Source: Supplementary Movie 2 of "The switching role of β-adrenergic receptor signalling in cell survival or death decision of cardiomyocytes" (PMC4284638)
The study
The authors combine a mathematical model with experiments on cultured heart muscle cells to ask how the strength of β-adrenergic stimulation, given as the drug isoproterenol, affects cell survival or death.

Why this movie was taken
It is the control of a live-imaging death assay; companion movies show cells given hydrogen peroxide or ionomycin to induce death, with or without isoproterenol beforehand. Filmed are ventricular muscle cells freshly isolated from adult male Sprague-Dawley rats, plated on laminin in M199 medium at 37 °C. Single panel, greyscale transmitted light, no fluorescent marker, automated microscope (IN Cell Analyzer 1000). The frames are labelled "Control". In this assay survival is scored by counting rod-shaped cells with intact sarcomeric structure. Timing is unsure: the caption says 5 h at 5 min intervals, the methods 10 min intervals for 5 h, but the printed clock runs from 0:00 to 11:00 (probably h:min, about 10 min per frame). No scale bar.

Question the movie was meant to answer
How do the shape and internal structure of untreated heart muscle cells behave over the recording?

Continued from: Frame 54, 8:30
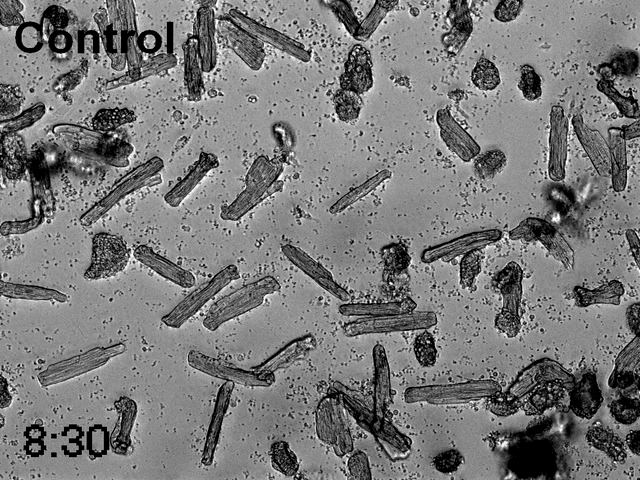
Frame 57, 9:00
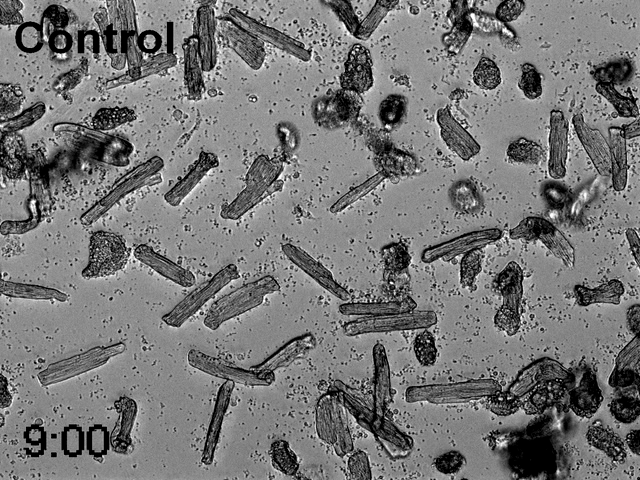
The left-hand member of the upper-right rods keeps shortening, from about 17 to nearly 25 percent below its original length in thirty minutes, mostly as its upper end draws down. Its two right-hand neighbours keep their length, so drift or focus is not the cause, and a tilt would not progress this steadily. Edges and striation remain, which fits a continuing rise in resting calcium or failing relaxation rather than a twitch or sudden collapse. The thin rod at the right edge is also shorter than it was earlier in the hour.

The oval granular cell turned at the broad rod's foot, then was back by 8:50 near its old place beside those rods. A long, flexible tether would explain the return better than a broken one. The broad rod's uncovered foot is squared and intact, though that rod is itself more than a tenth shorter than at the start.

By 9:00 collapsed cells and a loose aggregate have come in above the focal plane, hiding the slender rod's far end. It was complete at 8:50, so this is probably covering. The contracted lower-left rod and the dark cap persist, as does the granular foot below the cap.

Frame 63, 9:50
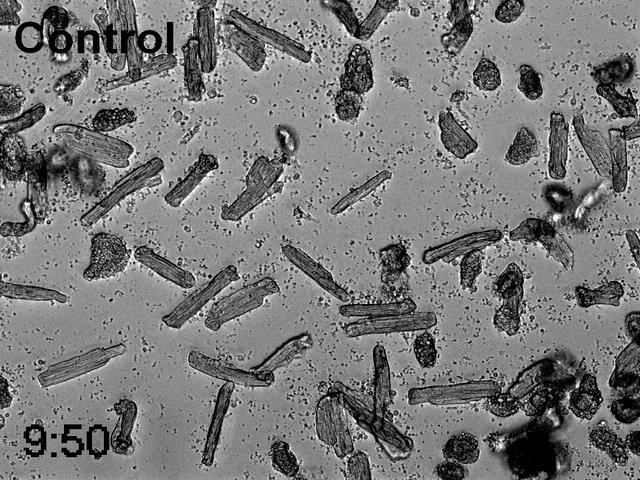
The broad rod near the oval granular cell shortens quickly between 9:40 and 9:50, on top of a slow loss of roughly 15 percent since the start. Its ends draw together, one flank becomes indented and the lower end less square, while lengthwise striation remains. Some myofibrils probably shortened more than others through locally raised calcium or early rigor, but a spontaneous twitch caught in this frame is equally possible. The oval cell had left this rod's foot about an hour earlier, so contact is not an obvious trigger.

The left-hand member of the upper-right rods continues its gradual shortening, now over a quarter below its original length and still striated. The broad rod beside the long diagonal rod near the top has drawn in its upper end and is becoming irregular, and the thin rod at the right edge is shorter and mottled. Uncovered by 9:10, the slender rod near the centre is complete and striated, confirming it was only hidden; the broad upper-left rod is also largely exposed and still long.

The oval cell turned again beside a brief visitor, and a collapsed cell settled near the lower-right mass at 9:20 and stayed. The earlier abrupt contractures persist.

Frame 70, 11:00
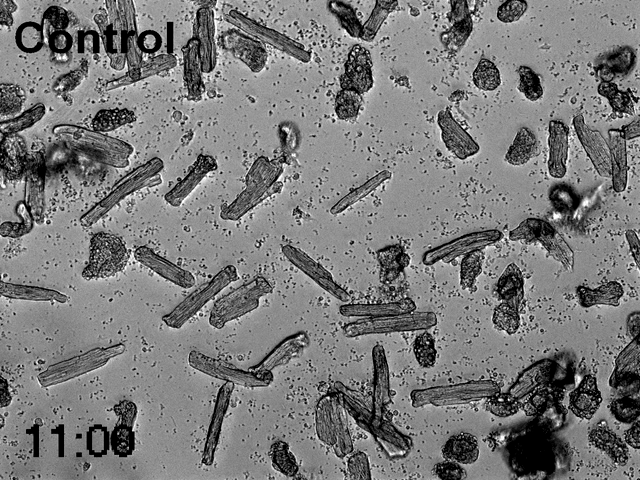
Untreated myocytes are being lost both gradually and suddenly in the last hour. The left-hand member of the upper-right rods ends over a third shorter than it began, after nearly four hours of steady shortening. The broad rod beside the long diagonal rod near the top becomes a mottled oval, the thin rod at the right edge collapses into granular lobes, and the left arm of the V-shaped pair at the top edge darkens and crumples. Beneath the dark cap, the lower cell is now mostly a round granular mass. The contracted lower-left rod is partly hidden by the printed clock.

Other cells could still relax. The broad rod near the oval granular cell had returned by 10:10 to about its length before 9:50, though not to its starting length. The middle upper-right rod shortened at 10:10 and was long at 10:20, and the slender rod of the parallel pair left of centre shortened at 10:30 and was long at 10:40, so both were probably spontaneous twitches. At 11:00 the broad rod of that pair is shorter with an uneven end; with no later frame, twitch and contracture cannot be separated.

Most followable rods remain long and striated. Background loss over eleven clock hours is thus substantial but scattered among individual cells.

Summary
Adult ventricular myocytes stay long while ATP lets myosin release actin and resting calcium stays low; failure of either shortens them. Through eleven clock hours most attached rods kept this relaxed form, but losses began within the first two hours and accumulated. The left member of the short pair left of centre shortened from about 1:00, lost its striation by about 3:00 and became the half-round granular cell by 4:40; the blocky cell near the bottom edge rounded up between about 1:10 and 3:10. The slender upper-centre cell contracted over several hours. Two cells gave way abruptly: the upper segment of the long upright rod (3:50, then a cap at 6:00) and the lower-left rod (6:40). The lower upright cell turned granular from its foot, and rods near the top and at the right edge collapsed by 11:00. The left-hand upper-right rod held its length until about 7:00, then lost over a third. Brief shortenings (5:20, 6:10, 10:10, 10:30 and a dip at 9:50) reversed, so those cells could still relax. Already collapsed cells drifted in and out, probably through weak adhesion.

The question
Largely answered for shape. Most untreated myocytes remain elongated and striated; the slender rod near the centre and the stepped rod at lower left changed length by only about 1 percent. There was no synchronous wave of death. However, about ten of roughly fifty initial rods, a fifth, collapsed or strongly contracted, and several others shortened while staying rod-shaped: the waisted cell by about 27 percent, the short rod left of centre 20, the broad rod near the oval cell 17, the lower-right horizontal rod about 12. The companion hydrogen peroxide movie, on the same printed clock, ends with nearly all rods collapsed or gone, so the control is mostly stable, with scattered background loss. Internal structure is answered less well: lengthwise striation persists in surviving rods, but sarcomeres are barely resolved. Covering by drifting cells and the uncertain clock, which repeats three frames, limit any rate.

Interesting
First, several rods shortened slowly for hours while keeping their striation, and the lower-left rod did so before it collapsed in one step. They may pass through a stage of raised resting calcium or incomplete relaxation. I am confident of the shortening, not the cause. Rat myocytes stored in the cold without a myosin inhibitor also had short sarcomeres and fewer rods after a day (PMC4522161), and in mouse myocytes blebbistatin improved survival (PMC4760411). Calcium and ATP imaging, with and without such an inhibitor, could separate the causes.

Second, contraction was often uneven, leaving knobbed ends in the lower-left rod, the waisted cell and the short rod left of centre, and a granular front that spread from the foot of the lower upright cell. Former intercalated-disc ends, perhaps damaged during isolation, may admit calcium first. This is speculative; fast calcium imaging with a membrane-integrity dye would show where injury starts.

Third, some collapsed cells stayed attached where they contracted while others drifted in and left within ten minutes. Counting rounded cells may therefore misstate deaths. I am confident that cells were exchanged, less sure that adhesion explains it. Tracking labelled cells, staining integrin contacts and varying flow would test this.

